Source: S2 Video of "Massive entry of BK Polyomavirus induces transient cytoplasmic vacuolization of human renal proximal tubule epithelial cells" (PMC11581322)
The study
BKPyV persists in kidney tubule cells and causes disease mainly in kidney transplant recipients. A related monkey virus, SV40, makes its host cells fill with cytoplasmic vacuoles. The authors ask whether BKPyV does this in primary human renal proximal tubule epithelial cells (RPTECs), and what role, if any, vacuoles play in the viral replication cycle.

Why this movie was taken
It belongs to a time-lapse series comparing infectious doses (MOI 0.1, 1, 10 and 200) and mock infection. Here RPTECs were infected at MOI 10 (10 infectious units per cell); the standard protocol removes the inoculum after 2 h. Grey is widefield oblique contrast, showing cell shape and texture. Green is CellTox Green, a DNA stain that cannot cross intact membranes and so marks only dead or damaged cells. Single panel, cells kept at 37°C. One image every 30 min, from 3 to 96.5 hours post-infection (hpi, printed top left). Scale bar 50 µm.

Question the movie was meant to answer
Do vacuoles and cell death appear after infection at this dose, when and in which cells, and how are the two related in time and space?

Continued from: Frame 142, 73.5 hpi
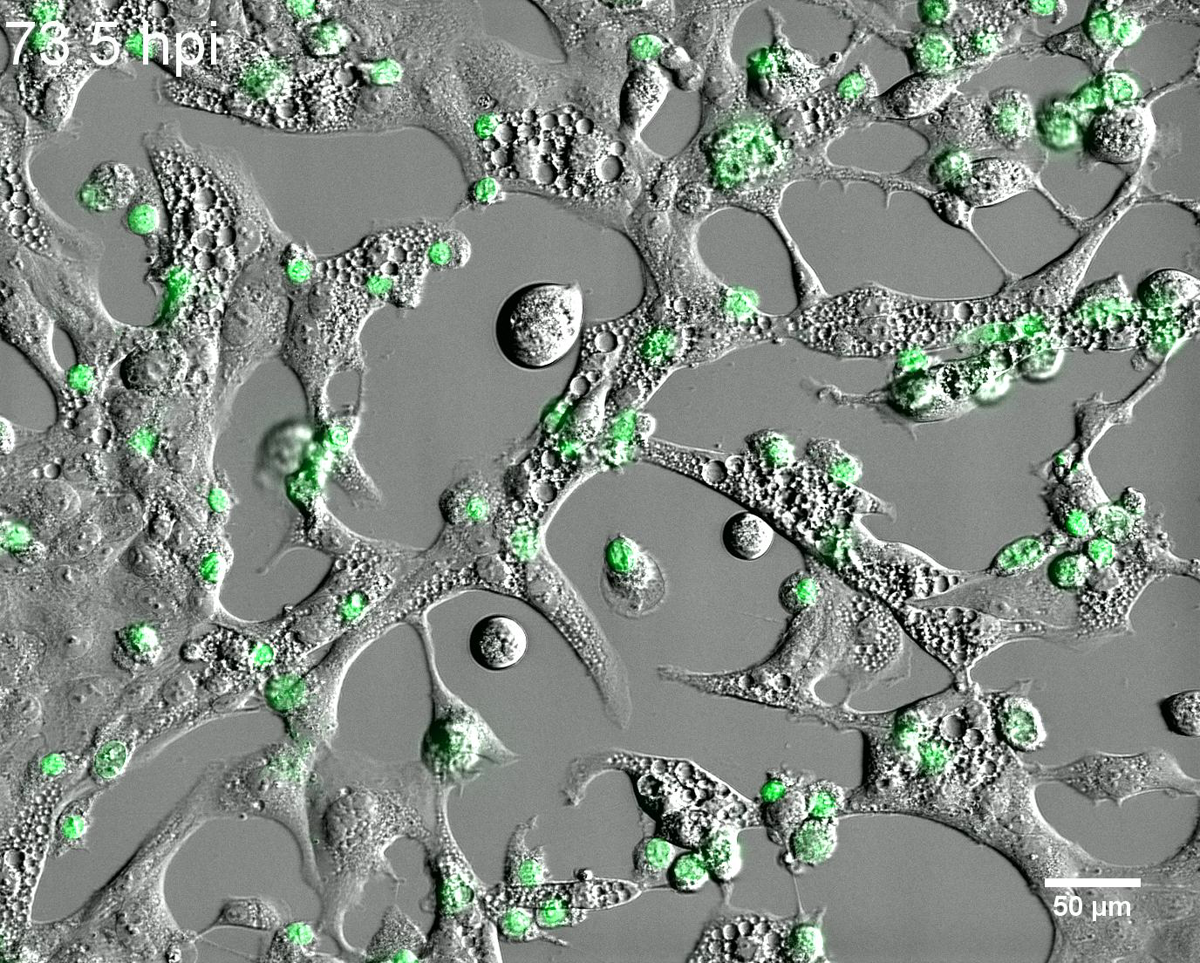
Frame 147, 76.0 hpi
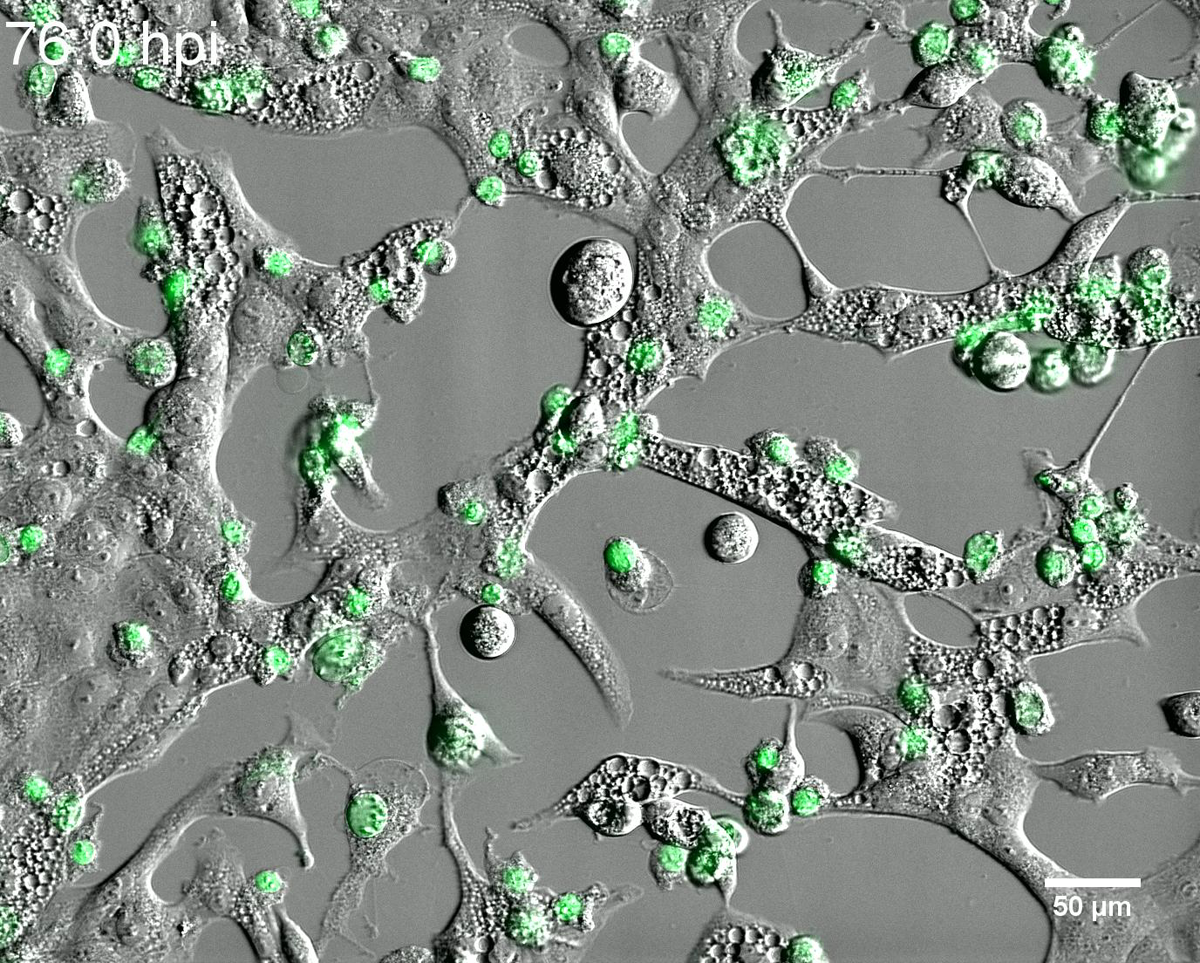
Membrane failure doesn't follow one shape sequence in these infected cells. At lower left, a granular cell took up CellTox Green by 75.0 hpi while still spread; its large nucleus now sits in a thin, ragged cytoplasm, from which a clear bleb swelled by 76.0 hpi. At upper left, by contrast, a cell balled up around 74.5 hpi and was permeable within half an hour. The round cell on the right-hand foamy band became dye-positive only by 76.0 hpi. The large detached central cell stays sealed after hours without firm anchorage and has settled against the band again.

Vacuoles may be reversible: in the upper-central foamy cell, large vacuoles up to about 15 µm begin to give way to finer vesicles from about 75.0 hpi, without an obvious dye-filled nucleus of its own, although a fresh corpse appears on its edge. Fluid loss or fragmentation could explain this, though contraction may hide some. At lower right, coarse vacuoles instead spread through a band near corpses.

Contraction keeps pulling the network apart: the lower-left bridge tore by about 75.5 hpi, leaving smeared dye on the surviving cell below.

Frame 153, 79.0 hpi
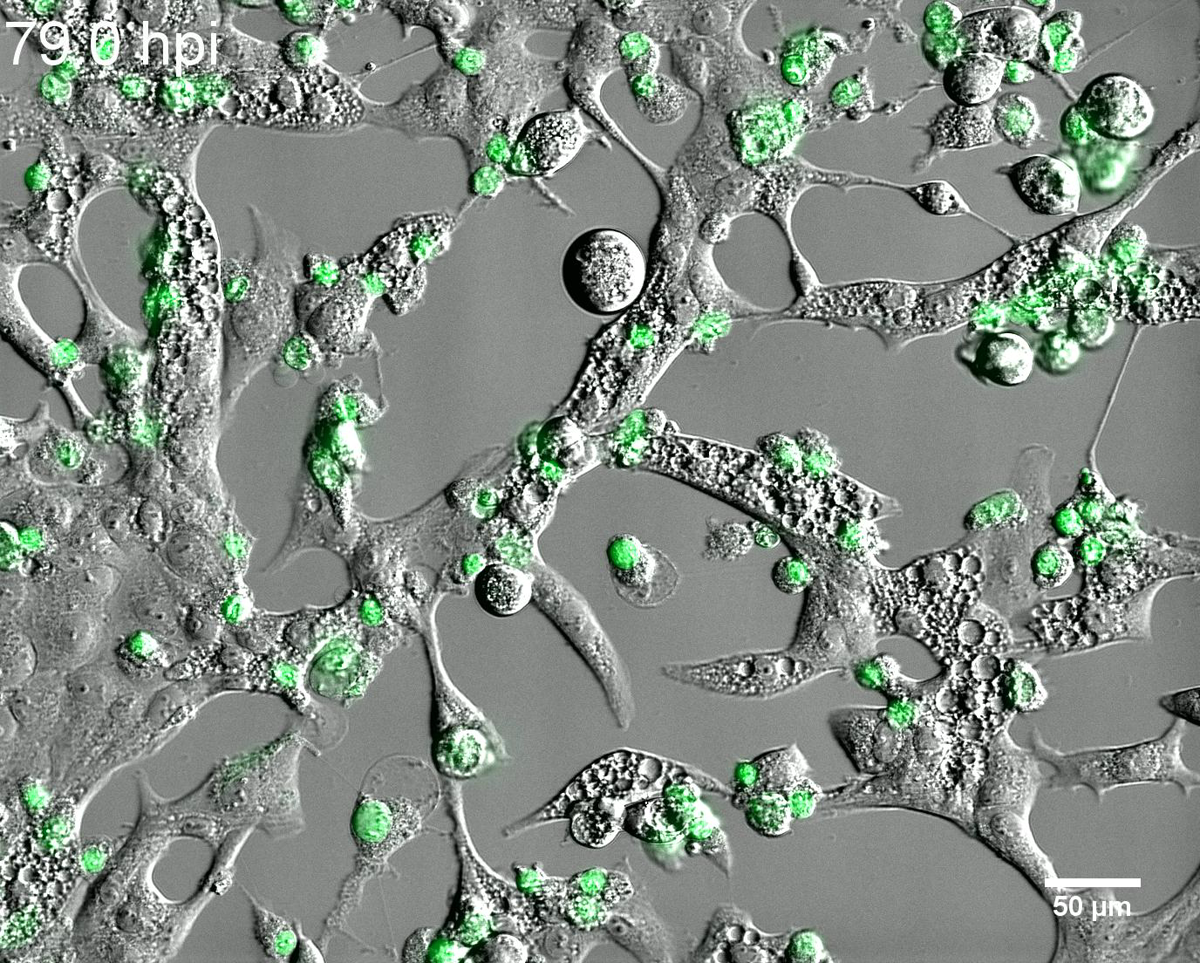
Anchorage loss is now pulling foamy cells off the sheet before their membranes fail. In the upper-central foamy cell, where vacuoles had become finer, the spread body contracts by 78.5 hpi into a compact, CellTox-negative mass and by 79.0 into a spindle, so finer vacuoles did not mean recovered adhesion. At upper right, a vesiculated spindle rounds up over about two hours, also without dye.

Detachment may only delay death: the free round cell beneath the right-hand foamy band, probably one of the two sealed since 71.0 hpi, collapsed between 78.0 and 78.5 hpi into a ragged remnant beside a small dye-positive body, likely its nucleus. The large central cell remains round and sealed. At lower left, the permeable cell keeps its clear bleb and its nucleus hardly changes size over these three hours, so permeability doesn't always bring prompt nuclear collapse.

Vacuoles coarsen toward the lower right, though contraction of the band may have carried some there. Beside these corpses a cell still pushes out a lamella, so protrusion survives locally.

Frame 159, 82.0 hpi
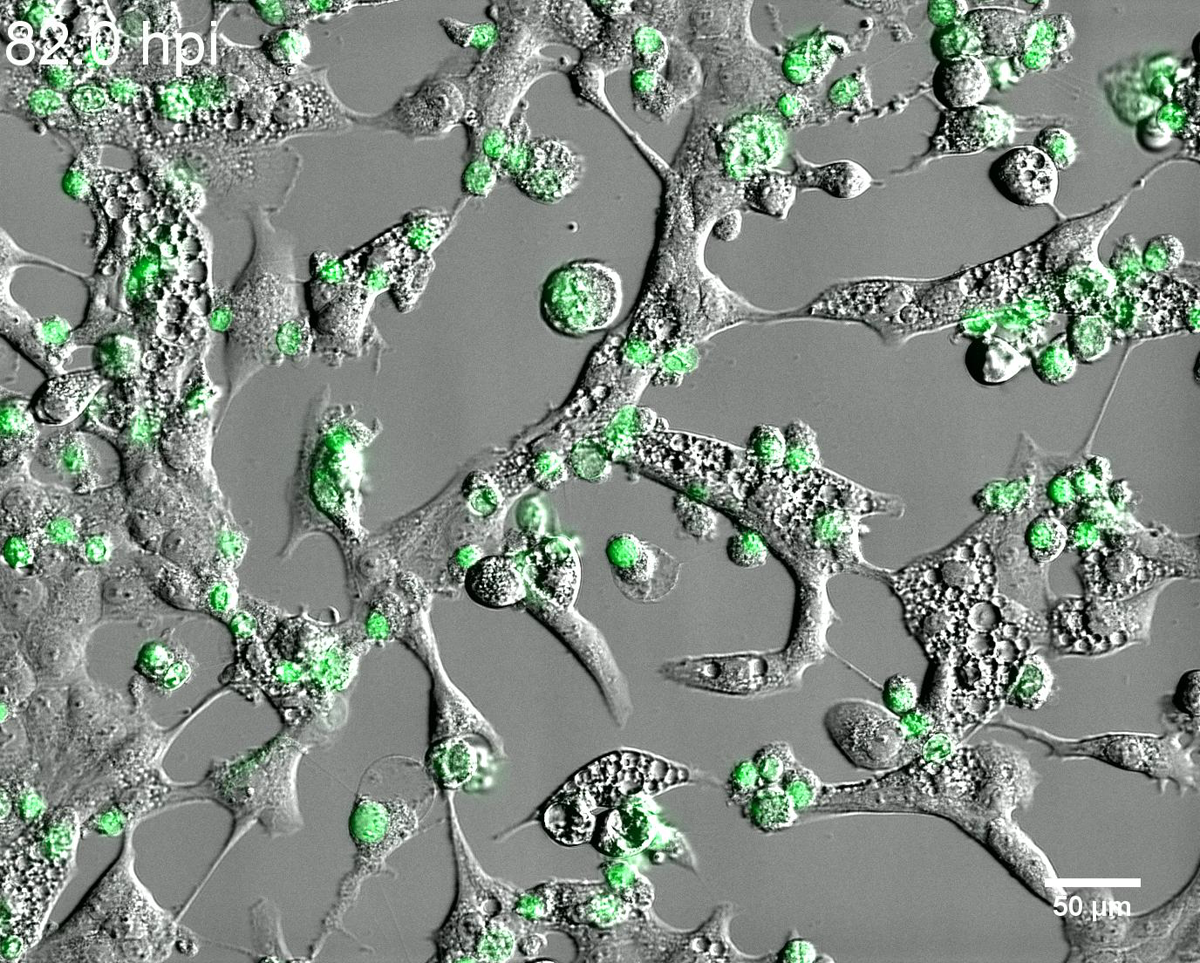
Detached cells are now completing the path to rupture, including one with a documented vacuolated history. The upper-central foamy cell, contracted to a CellTox-negative spindle at 78.5 hpi, became a knobbly ball by 79.5 and was permeable by 80.0 hpi. Vacuolation, vacuole refinement, contraction and rupture thus followed in order, though order alone doesn't show that vacuoles caused death.

The large central round cell, sealed for many hours, showed clear vacuole-like spaces around 80.5 hpi and took up dye abruptly by 81.5 hpi. Detachment therefore only delayed its death; its barrier failed within half an hour, not by slow leakage.

Tension keeps severing survivors. At upper right, a cell lost its lower anchor around 81.0 hpi and recoiled into a dye-negative ball, while its beaded neighbour lost its far tether. The left-hand sheet is also tearing into strands. Yet the large-vacuole mass at lower right still appears largely sealed even as its link to the central foamy band thins to a thread, so heavily vacuolated cells can still outlast less foamy ones.

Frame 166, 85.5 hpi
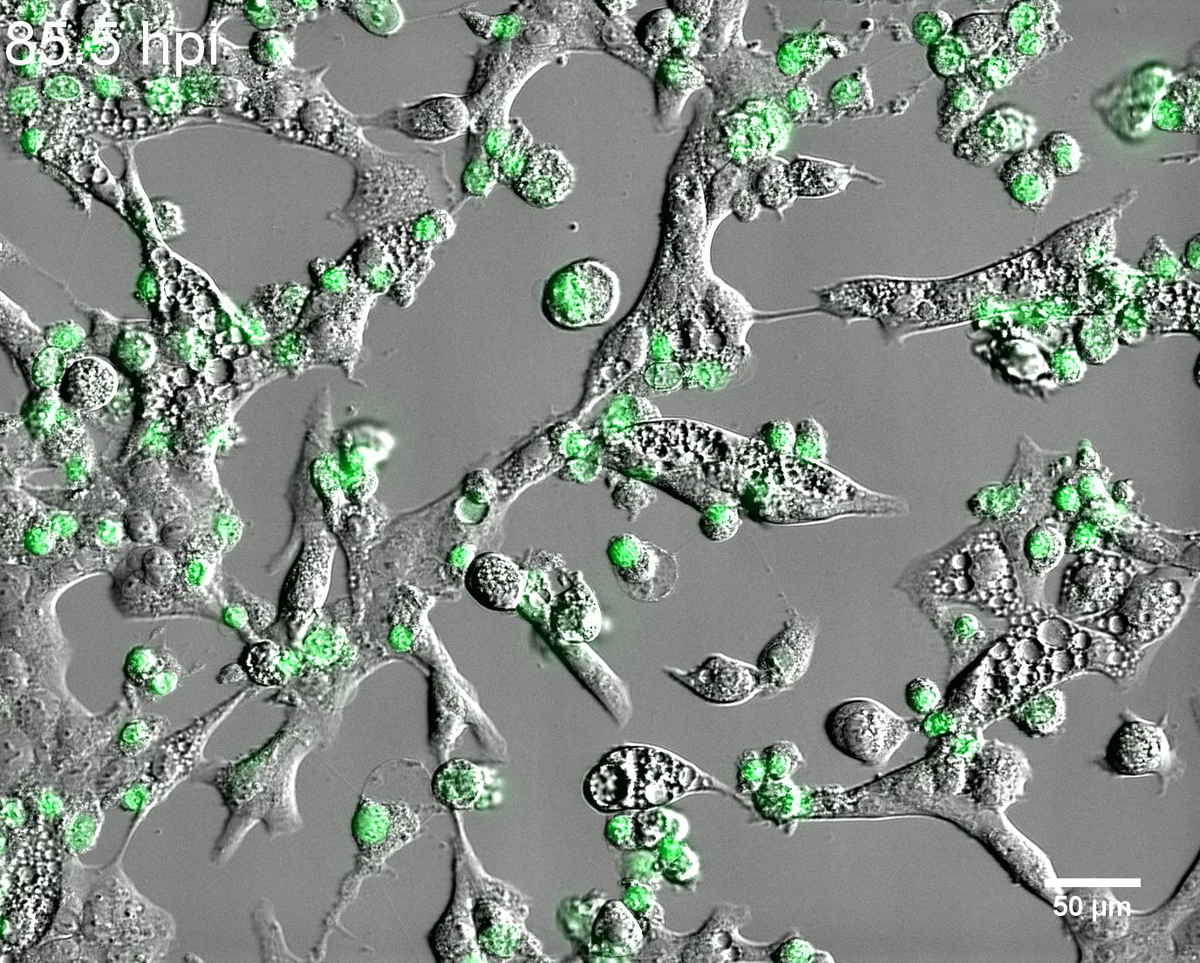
Membrane failure is overtaking a poorly vacuolated cell while its heavily foamy neighbour survives, again showing that large vacuoles don't predict who dies next. At upper left, a finely granular cell still spread at 83.5 hpi was blebbing violently by 84.0, a smooth ball by 84.5 and dye-positive by 85.0 hpi. Beside it, the large-vacuole mass stretches into a strand without a clear dye-filled nucleus of its own, though overlying corpses obscure parts.

Vacuolated cells aren't protected, however: the upper-right cell that had rounded up by about 79 hpi, with vacuole-like spaces and a thin lower anchor still visible at 82.0, was permeable at 82.5 hpi.

Contraction keeps breaking the network. The right-hand foamy band shortened and its arched link thinned and snapped between 85.0 and 85.5 hpi, freeing two joined cells. The arched one shows its first faint dye at 85.5 hpi while its vacuolated partner excludes it, so here anchorage and membrane fail almost together. A rounded cell at lower right still hangs from its corpse cluster, sealed. The lower-right foam lost its thread to that band and now lies against another foamy patch; contact or rearrangement, rather than new vacuolation, may explain its wider extent.

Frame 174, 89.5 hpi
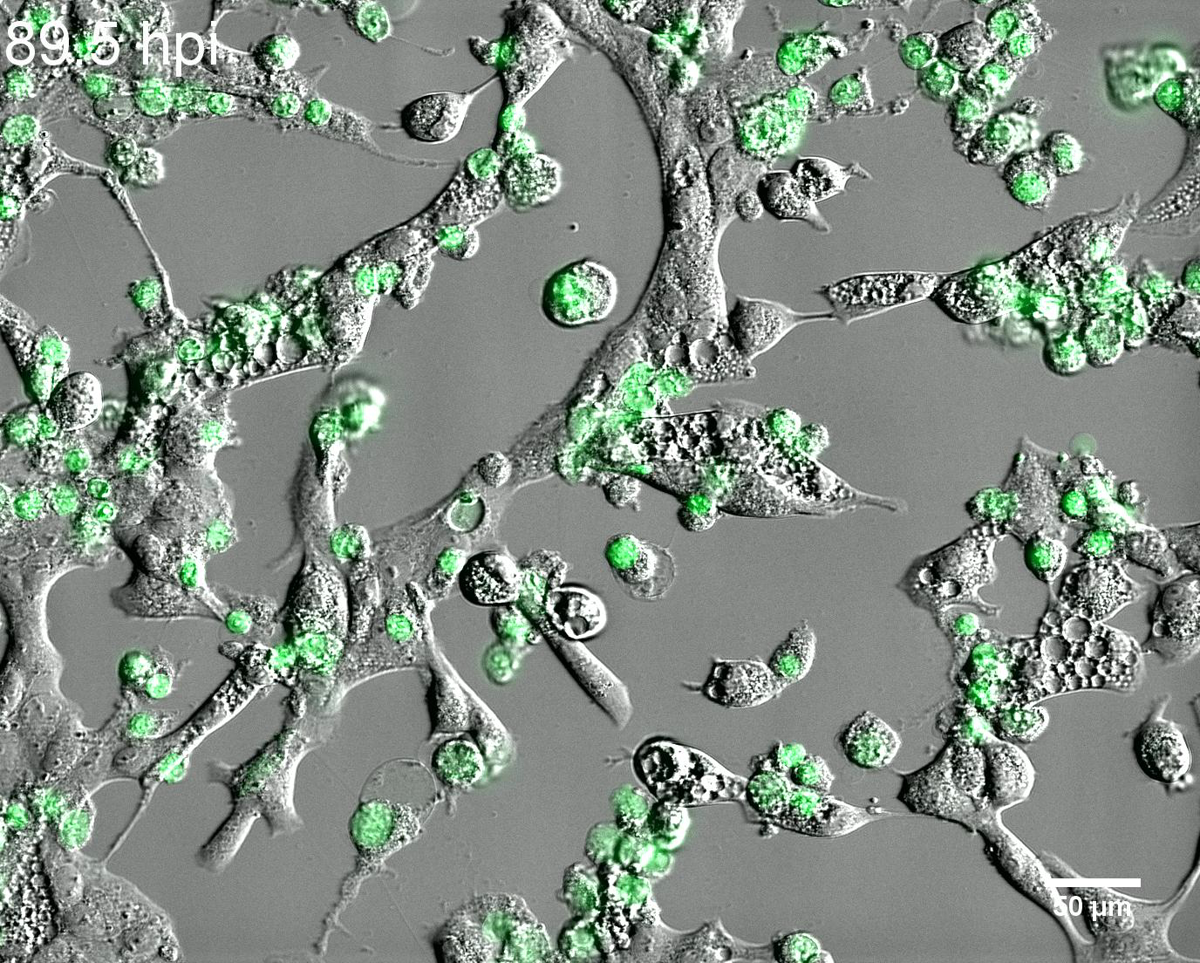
Lost anchorage is again followed by rupture, while the most foamy cells contract without failing. The arched cell freed from the right-hand band filled with CellTox Green by 86.0 hpi, within an hour of its link breaking. The rounded cell at lower right that hung from a corpse cluster at 85.5 hpi was sealed until 86.5, took up dye by 87.0 and then shrank to a ball. A nearby rounded cell is still dye-negative, so the lag remains variable.

At upper left, a broad, finely granular cell tore free of the upper strand between 86.0 and 87.0 hpi, briefly trailed a tail and drew it into the band below. Its large-vacuole neighbour thinned to a thread and was hauled into the same band, crowding vacuoles and corpses together, so denser foam here may be packing rather than new vacuolation.

The central vertical band differs: vacuoles of about 15 µm now lie beside its corpses where mainly small vesicles were visible at 85.5 hpi. That suggests continued swelling or fusion, although contraction may have exposed some. The teardrop-shaped foamy cell below it still appears sealed.

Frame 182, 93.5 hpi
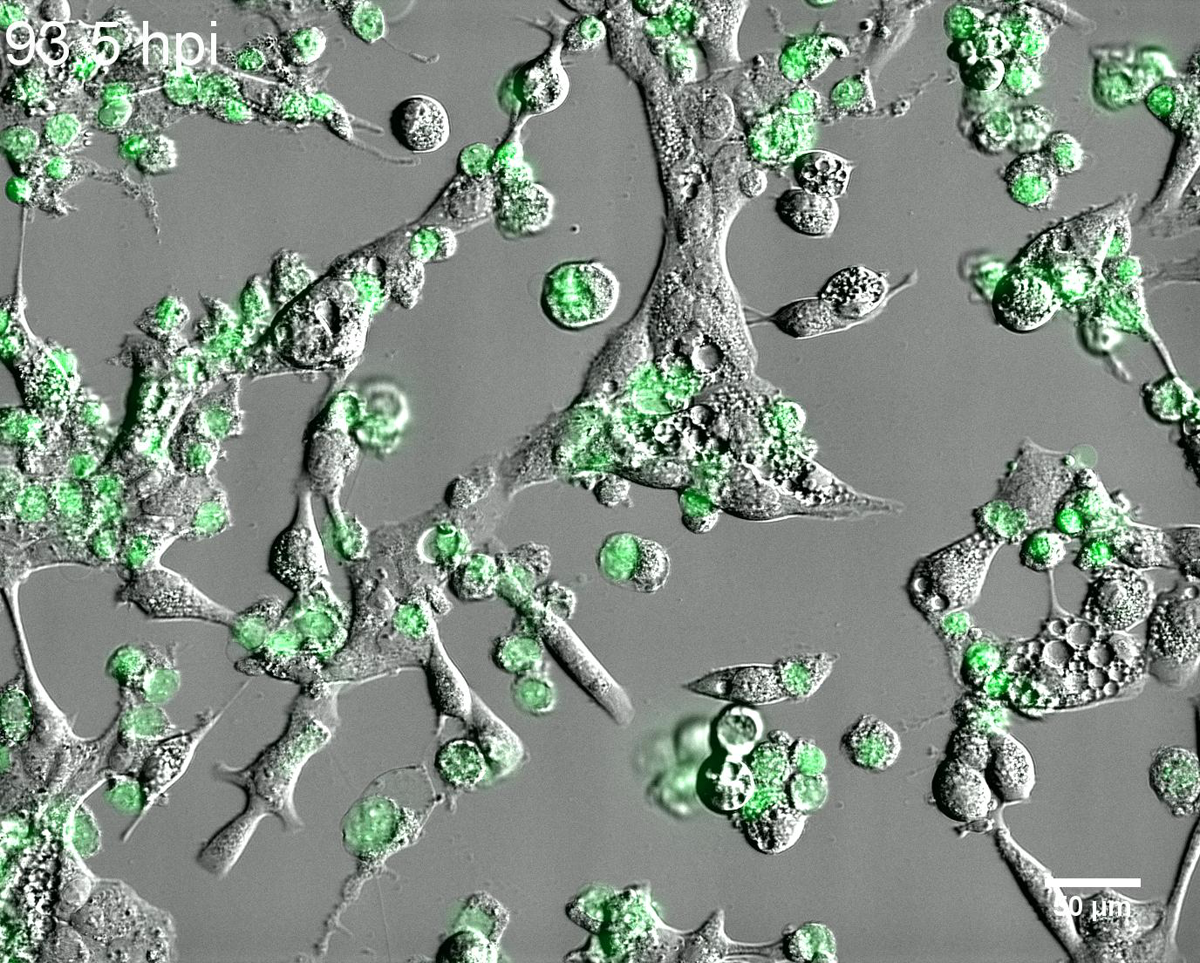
The foamy cells' large vacuoles persist while other cells still go through rounding and rupture. The lower-right mass keeps vacuoles of about 15 µm with no clear dye-filled nucleus of its own. By contrast, two rounded cells below the centre, one with a large vacuole-like space, collapsed to small, faintly CellTox-positive remnants by about 92.0 hpi. In the left-hand column, a cell blebbed violently at 91.5 hpi and was replaced by fresh dye-positive bodies by 92.0 hpi, so its barrier probably failed within half an hour.

Lost anchorage still has variable consequences. Right of centre, the foamy spindle parted from its corpse cluster by 91.0 hpi and recoiled, vacuoles intact and dye-negative. At lower centre, a vacuolated pair and its corpses balled up after their tether gave way between 92.0 and 93.0 hpi.

Contact can also re-form: the central vertical band closed onto the foamy teardrop below it. Its large vacuoles are now less conspicuous, as are those at upper left, but contraction and overlying corpses could hide them.

